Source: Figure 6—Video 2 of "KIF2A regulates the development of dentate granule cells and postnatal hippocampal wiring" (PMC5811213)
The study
KIF2A is a kinesin that uses ATP to take microtubules apart. The authors delete its gene after birth in mice with a tamoxifen-inducible knockout, and study dentate granule cells, neurons of the hippocampus, in the animal and in culture.

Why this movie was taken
It shows live knockout cells; a companion movie (Video 1) shows a wild-type cell. Tamoxifen was started at postnatal day 3, and dentate gyri were dissociated at day 5 and plated on poly-L-lysine and laminin. Most cultured cells are granule cells. Single greyscale panel, apparently transmitted light; no fluorescent marker is mentioned. Filming began at the end of day 2 in culture and lasted 8 h by the caption (the main text says 24 h at day 2). No clock or scale bar is visible and the frame interval is not given. The coloured strip at the left edge is not explained, perhaps a progress bar. The recorded cell is not marked; several cells are in view.

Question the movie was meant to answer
How do the axon, dendrites and cell body of a granule cell without KIF2A behave over time?

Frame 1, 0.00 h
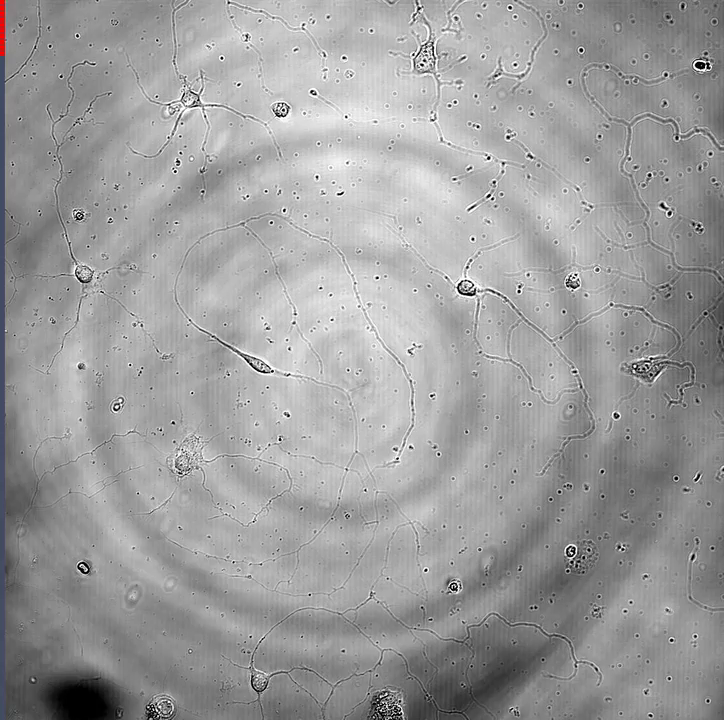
These are neurons dissociated from the young dentate gyrus, probably mostly granule cells, rebuilding their shape on laminin. Normally such a cell puts out several neurites; one becomes a fast-growing axon, while the others stay short and mature into dendrites. Microtubules fill each neurite, and its length depends on the balance between their assembly, transport and actin-driven advance at the growth cone, and their disassembly. KIF2A contributes to the last by peeling tubulin off microtubule ends, so the movie asks whether cells without it can still restrain their neurites and keep axon and dendrites distinct.

At the end of day 2 the neurons have already left the stage of short, equal processes. A spindle-shaped neuron sends a long, looping, branched neurite from one pole and another long process, which enters a branching meshwork, from the other, so neither is obviously the short dendrite. A round-bodied neuron nearby has one long, forked neurite, probably its axon, plus several thinner ones, and a multipolar cell above it carries many moderate-length neurites. Most cell bodies look intact; a few rounded or granular ones may be dying. Long secondary neurites would fit loss of length control, but one frame cannot show growth, and without markers or a wild-type comparison neurite identity remains a guess.

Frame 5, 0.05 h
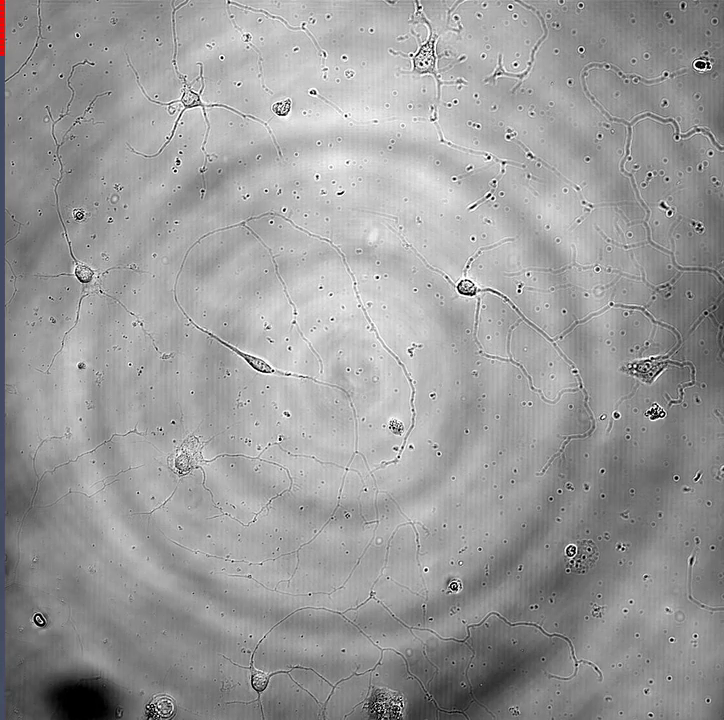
Over about three minutes, a single step between exposures, the knockout neurons keep their arbors almost unchanged: cell bodies stay anchored and the main neurites neither lengthen nor withdraw measurably. This is too short to judge length control, since neurites usually advance only a few micrometres in this time.

The clearest remodelling is local. At the bend of the spindle-shaped neuron's second process, a fine side projection collapses to a stub, and the sharp corner becomes a smooth curve. Probably an actin-rich side protrusion let go of the laminin, so the neurite shaft, under tension, relaxed along a gentler path. This can happen in wild-type neurons too, and does not show that microtubules shortened or that KIF2A loss was responsible.

Several rounded, granular bodies vanish or appear between the stationary neurons, including beside the spindle-shaped neuron's looping neurite. They are probably unattached, dying cells or fragments drifting in the medium, not migrating neurons.

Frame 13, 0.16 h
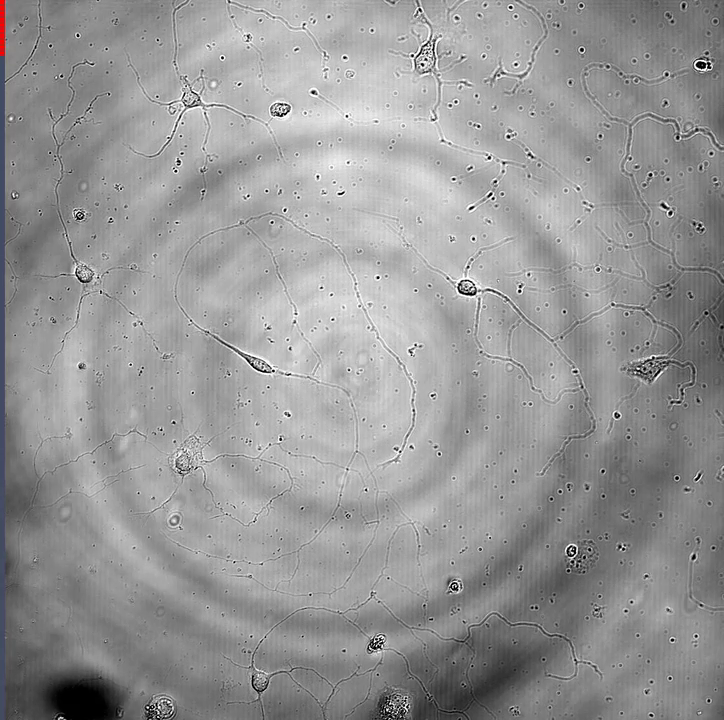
The knockout neurons are probing their surroundings at the neurite tips while their long shafts stay put. The best example is the spindle-shaped neuron. A side branch of its looping neurite, which ended just short of the cell's own second process, bends its tip back toward the cell body and meets or crosses that process, staying there to the end of the interval. Actin-driven filopodia probably found and gripped the other shaft, though transmitted light cannot distinguish adhesion from simple overlap.

The main end of the same looping neurite surges and then gives way. Midway, a faint leading thread firms into a process that reaches across the branches of the cell's own second process. By the end it has thinned back to a splayed growth cone with only a faint thread ahead. Actin protrusions had probably carried the tip forward before microtubules could hold the new length.

Wild-type growth cones behave this way too, so these few minutes do not test microtubule disassembly by KIF2A. The smoothed bend in the second process persists, and granular bodies continue to come and go, supporting drift rather than migration.

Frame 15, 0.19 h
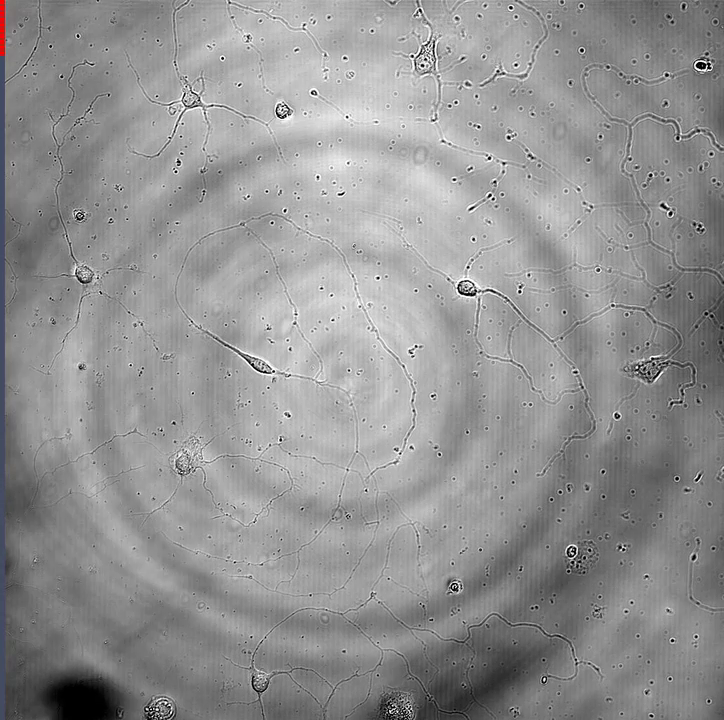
The spindle-shaped neuron is re-extending the main end of its looping neurite. The growth cone, splayed and drawn back a moment earlier, gives way to a firm shaft that again reaches a branch of the cell's own second process. The new shaft follows the path of the earlier extension, where a faint thread had remained, so three minutes was enough: the cell is probably refilling a thin, still-attached extension with membrane and microtubules rather than crossing new ground. The side branch still meets the second process, making adhesion more likely than chance overlap.

That second process is angular again at its bend, with fine projections, so the earlier smoothing was reversible remodelling rather than lasting relaxation.

Beside the upper multipolar neuron, a neurite that ended in two prongs withdraws one while the other extends toward that neuron. Local disassembly therefore still seems possible without KIF2A, probably through other microtubule regulators or actomyosin pulling, though a wild-type cell might do the same.

A granular body over the lower neuron's arbor has gone, leaving the neurites beneath intact.

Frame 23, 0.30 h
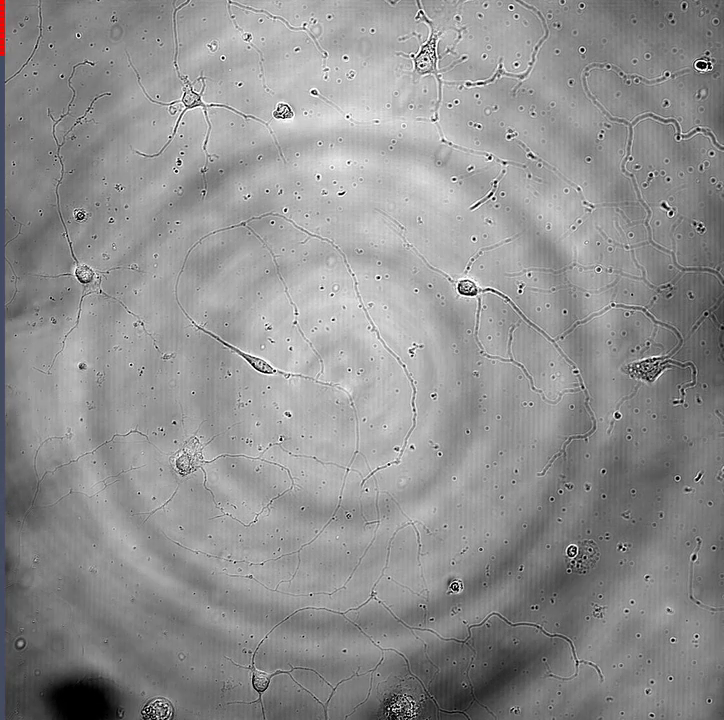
The knockout neurons keep their long shafts in place and remodel at tips and side protrusions. The neurite approaching the upper multipolar neuron has grown on and now meets or overlaps that cell's lower process, while a short downward prong reappears behind its tip. The earlier withdrawal was therefore one turn of a grow-and-retract cycle. Actin probably opens each prong, and microtubules entering it decide whether it lasts.

The spindle-shaped neuron puts out a short side process from the shaft of its looping neurite, past the apex. It could become a collateral branch if microtubules invade it, but as yet it may be only a filopodium. The bend in the cell's second process is smooth again, so that site keeps switching.

Below the round-bodied neuron, the side branch reaching toward its thick neurite draws back slightly. Shortening still occurs without KIF2A, but this does not reveal whether microtubules depolymerised or actomyosin pulled the tip in. Main neurites show no clear overall lengthening.

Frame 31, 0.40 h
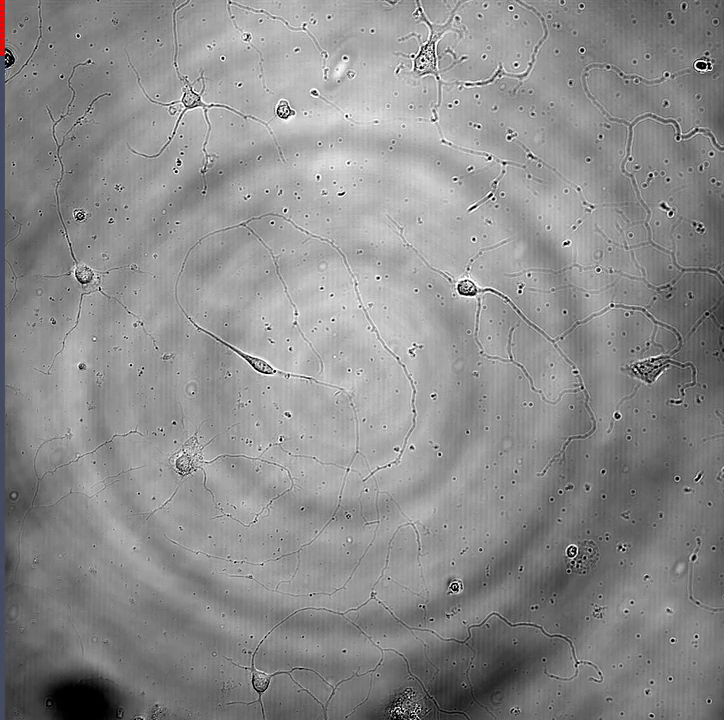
The knockout neurons are making small withdrawals and regrowths at their tips, while their long shafts show no clear net growth. The round-bodied neuron draws back the tip of its upper neurite, the one leading away from the thick process. A small retraction like this could come from actomyosin pulling or from microtubule loss by routes other than KIF2A.

In the spindle-shaped neuron, the side branch that met the second process now appears to end just short of it. That weakens my earlier reading of adhesion: the contact was at most brief. The bend in that process is angular again with fine projections, so it is still switching. The short side process past the loop's apex persists, but has not lengthened into a collateral.

The stippled cell with thick processes, below and beside the round-bodied neuron, becomes more angular, probably as its edge re-tensions on laminin. A large clump passes briefly through and a rounded granular body disappears, both consistent with loose debris or dying cells.

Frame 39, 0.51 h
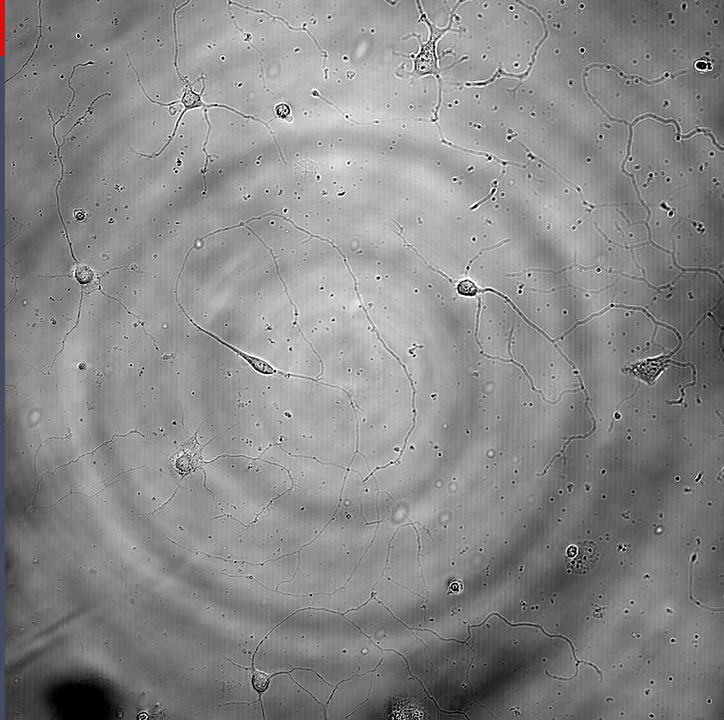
The spindle-shaped neuron is again exploring its own arbor. The side branch of its looping neurite turns its tip back toward the cell body and rejoins the cell's second process late in the interval, after ending just short of it. With the previous contact and separation, this looks like repeated touching and release, probably by actin-rich protrusions, rather than a stable junction, though overlap cannot be excluded. The second process curves smoothly at its bend, but fine projections now stand just beyond it, so protrusion has shifted along the shaft rather than stopped. The short process past the loop's apex persists without maturing into a collateral.

The round-bodied neuron's upper neurite keeps a splayed, two-pronged tip that has drawn back slightly more. Small retractions therefore continue without KIF2A, while the long shafts show no clear net growth.

The rounded cell beside the upper-left multipolar neuron loses one bulge and later puts out a pale one. This suggests membrane blebbing as the cortex detaches under pressure, and probably a dying cell, but it does not link death to KIF2A loss.

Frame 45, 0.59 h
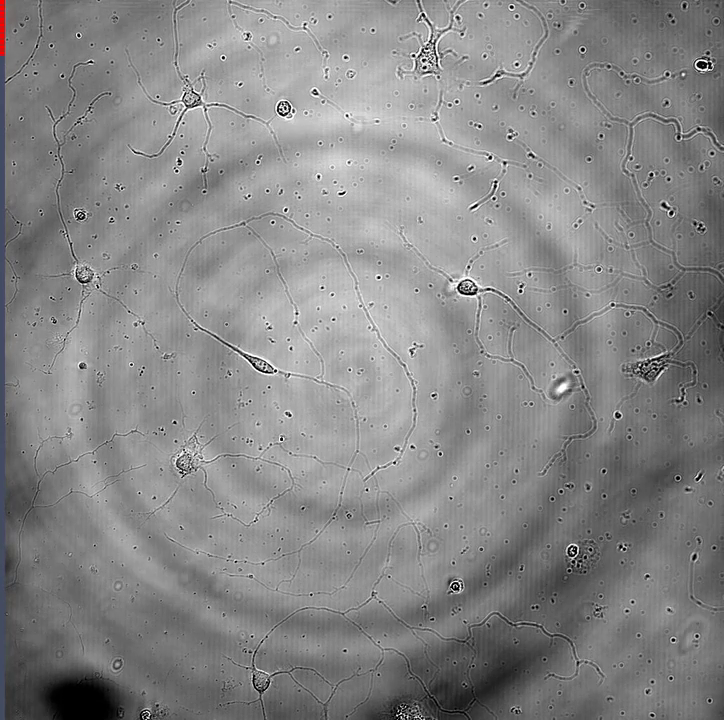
The spindle-shaped neuron keeps its long shafts stable while exploring sideways. From the outer bend of its looping neurite, between the cell body and the apex, short fine projections appear and are clearest at the end of the interval. They are probably actin-rich filopodia; one becomes a collateral only if microtubules enter and stabilise it. The older process past the apex still has not become one.

The hooked side branch tip straightens but stays at the second process throughout. Contact is therefore steadier than the repeated touching and release I proposed, although overlap remains possible.

The upper-left multipolar neuron turns a fanned lower tip into a cleaner, upturned end, probably as actin protrusions collapse on one side and the growth cone steers. Its rounded neighbour still blebs.

None of this shows runaway elongation of main neurites; wild-type neurons make similar short-term adjustments, so the effect of losing KIF2A must be judged over hours.

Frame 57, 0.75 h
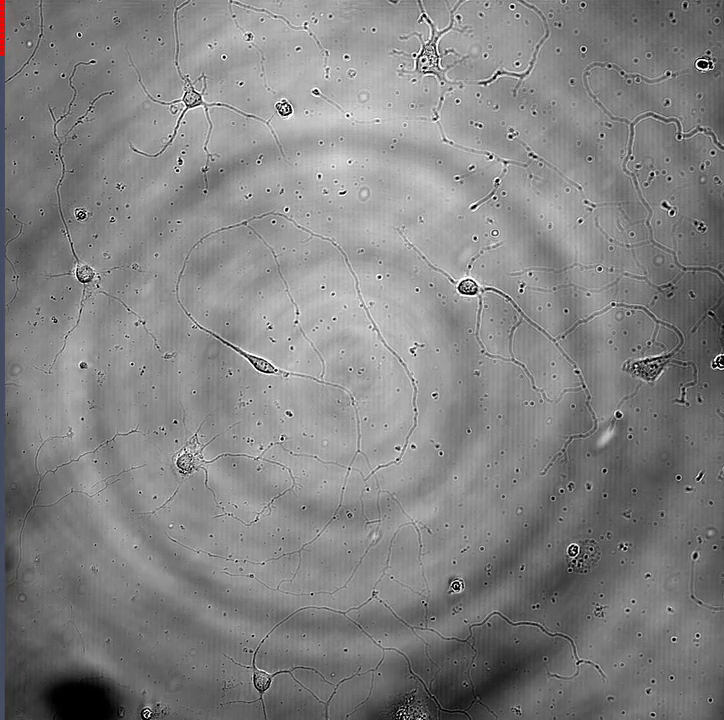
The round-bodied neuron is re-extending a branch onto its own arbor. The upturned side branch of its lower neurite reached the thick neurite when filming began and had since drawn back; it puts out fine projections and meets that shaft again in the last frame. Actin-driven protrusions probably re-bridged the gap, and the contact could last if adhesion holds and microtubules follow. A brief touch or simple overlap remains possible. The other arm of the lower neurite also curves across to the thick neurite, but a drifting body hid that stretch before, so I cannot call this new growth.

The same cell draws back its short upper neurite slightly, so extension and withdrawal coexist in one knockout neuron. The fine projections on the outer bend of the spindle-shaped neuron's loop have mostly faded without forming a collateral, as expected of filopodia that gain no lasting microtubules. The main shafts show no clear net growth, and nothing here is specific to losing KIF2A.

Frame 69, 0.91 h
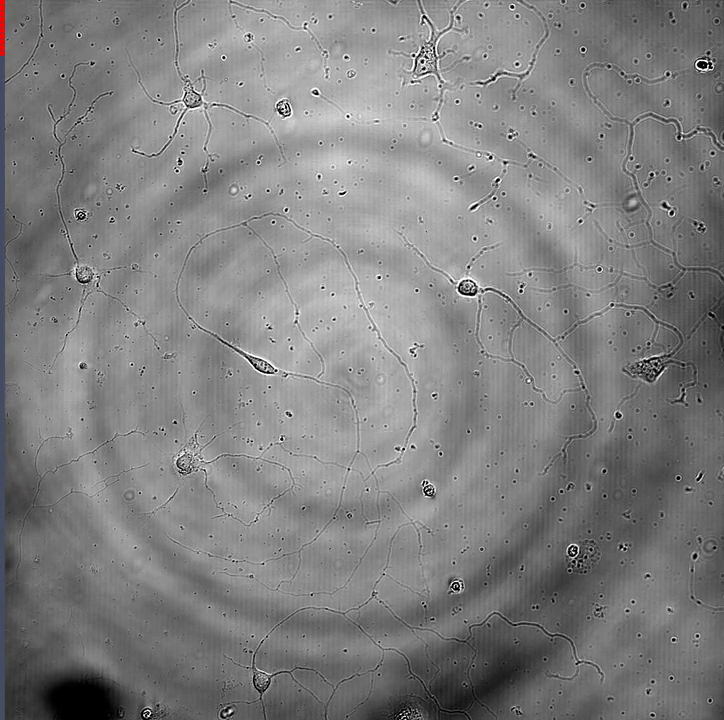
The knockout neurons are keeping some self-contacts and losing at least one contact with another process, while their long shafts hold position. The round-bodied neuron's upturned side branch still meets its thick neurite at the end of the interval, so the bridge was more than a momentary touch. Adhesion now looks more likely, though overlap is still possible. In the spindle-shaped neuron, the side branch stays at the second process while its tip hooks back toward the cell body midway. Its actin-rich end probably explores along that shaft.

By contrast, the neurite that reached the upper multipolar neuron's lower process appears to have drawn back, leaving a gap. That contact had not been stabilised, and shortening continues without KIF2A, by actomyosin pulling or other routes of microtubule loss.

One granular body crosses from beside the stippled cell toward the spindle-shaped neuron's loop on a nearly straight path, leaving the neurites undisturbed. This strengthens the case for passive drift.

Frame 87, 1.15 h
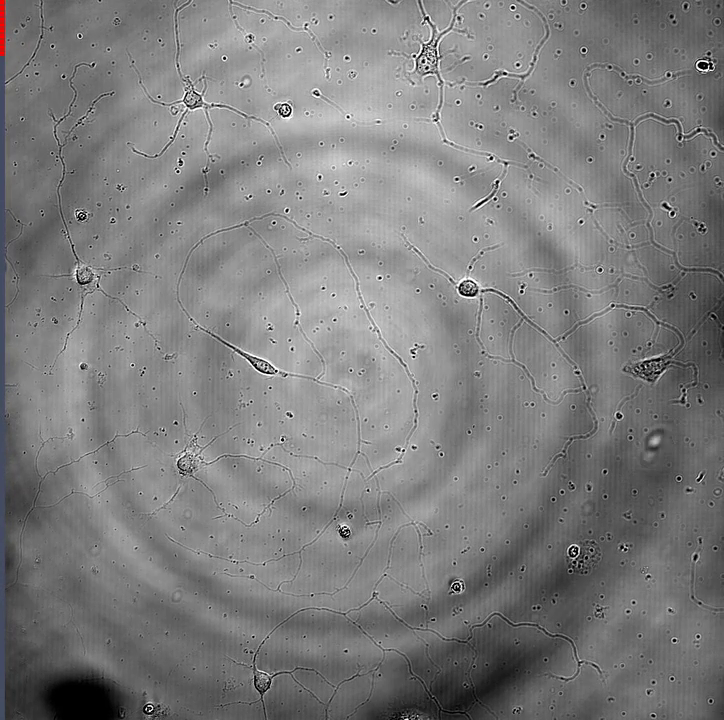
The knockout neurons are again growing back at sites where they had withdrawn, while their long shafts hold position. The neurite that had left a gap beside the upper multipolar neuron now reaches that cell's lower process again. Its earlier retreat was therefore another turn of the grow-and-retract cycle. Actin protrusions probably re-bridge the gap, but the contact lasts only if adhesion holds and microtubules follow. Farther along that lower process, a fine side projection has appeared at a branch point.

The spindle-shaped neuron's second process is quiet at its bend, which stays a smooth curve with few projections. By the end it carries a short new spike farther along its shaft, probably a filopodium, so protrusion continues at a different site. Its contact with the side branch persists, as does the round-bodied neuron's bridge to its thick neurite.

A granular body jumps early onto a branch of the second process and then stays put, so drifting debris can probably stick to neurites or laminin. None of this distinguishes KIF2A loss from normal exploration.

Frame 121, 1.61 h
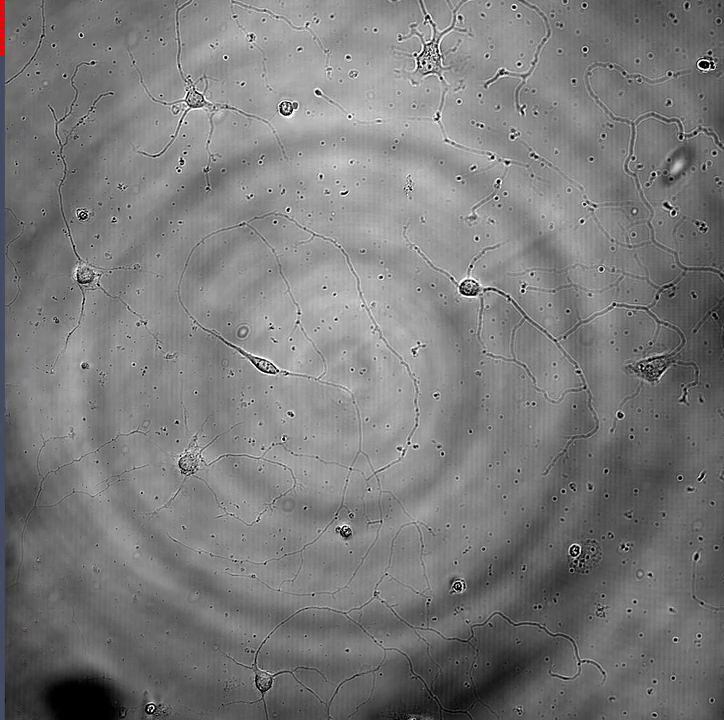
The knockout neurons are losing several contacts while reopening growth elsewhere, so their tips still turn over. The neurite that re-bridged to the upper multipolar neuron's lower process has drawn back again, while its downward prong is longer and thicker. Perhaps microtubules and membrane now favour that prong over the failed contact. A neurite that reached the stippled cell also leaves a gap, and the lowest neuron's upper branch no longer meets its neighbour. Neurite ends therefore shorten at several sites without KIF2A, through actomyosin pulling or other routes of microtubule loss; their shared timing may be coincidence.

A thick branch of the upper multipolar neuron's lower process does the opposite: its blunt end tapers, then opens a splayed growth cone that persists, with only slight advance.

In the spindle-shaped neuron, the short spike on the second process disappears, as expected of a filopodium that was not stabilised, while the side-branch contact and the short process past the apex persist. Its main shafts show no clear net growth.

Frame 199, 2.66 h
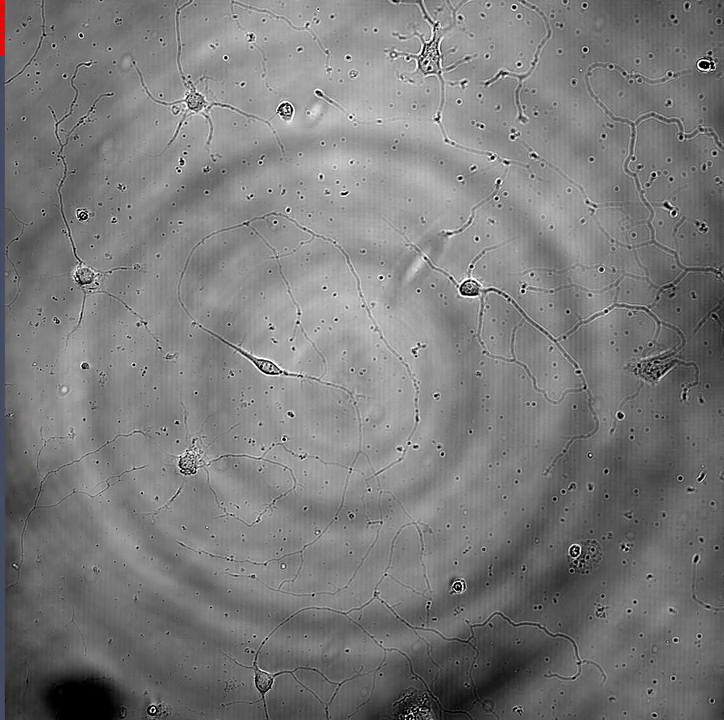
The knockout neurons are now showing net growth at selected branches, not just turnover. In the spindle-shaped neuron, the short process past the loop's apex lengthens toward the inner side branch and reaches or crosses it. It had looked like a filopodium that might fail, but it now behaves as a young collateral, probably because microtubules invaded it. The upper multipolar neuron's thick branch, whose growth cone had opened earlier, advances steadily from the middle of the interval onward, leaving a shaft behind. The round-bodied neuron also extends its long upper neurite through a finer tip.

The upper-left multipolar neuron does the reverse: its lower neurite loses a good part of its length, and the one beside it loses its upturned end. Losing KIF2A therefore does not block substantial shortening, though actomyosin and other microtubule-destabilising proteins could drive it. Growth at secondary branches would fit weakened length control, but wild-type neurons also form collaterals, and the arbor's main layout is unchanged.

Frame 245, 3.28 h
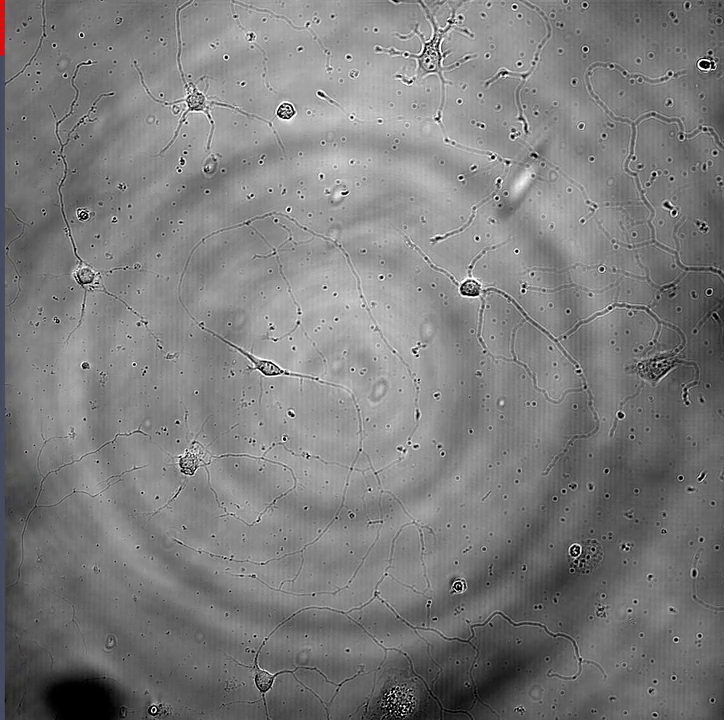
The spindle-shaped neuron begins sprouting from its cell body while shifting growth between its twigs. From about 2.85 h fine, splayed projections stand out from a cell body that had been smooth. By the end a slender process about one cell-body length long extends from the underside, and a branched one stands on the loop side. They probably start as actin-rich filopodia; those that microtubules enter can become neurites. New processes would fit weakened restraint without KIF2A: the wild-type cell at the centre of the companion movie makes none from its body in 8 h, though one cell per genotype cannot set a rate.

The inner side branch no longer reaches the second process: its distal stretch thins and shortens, while a sibling twig becomes a clear hook back toward the cell body. That contact was long-lived but reversible. Near the apex, the loop sprouts a second short process that grows down to meet the young collateral, whose end beyond the inner branch then forks.

The loop's main end draws back to a nearer branch of the second process, and a swelling stands out on the limb behind it, so the long shaft is losing ground as side growth starts. The upper multipolar neuron's thick branch advances slightly early, then nearly stalls.

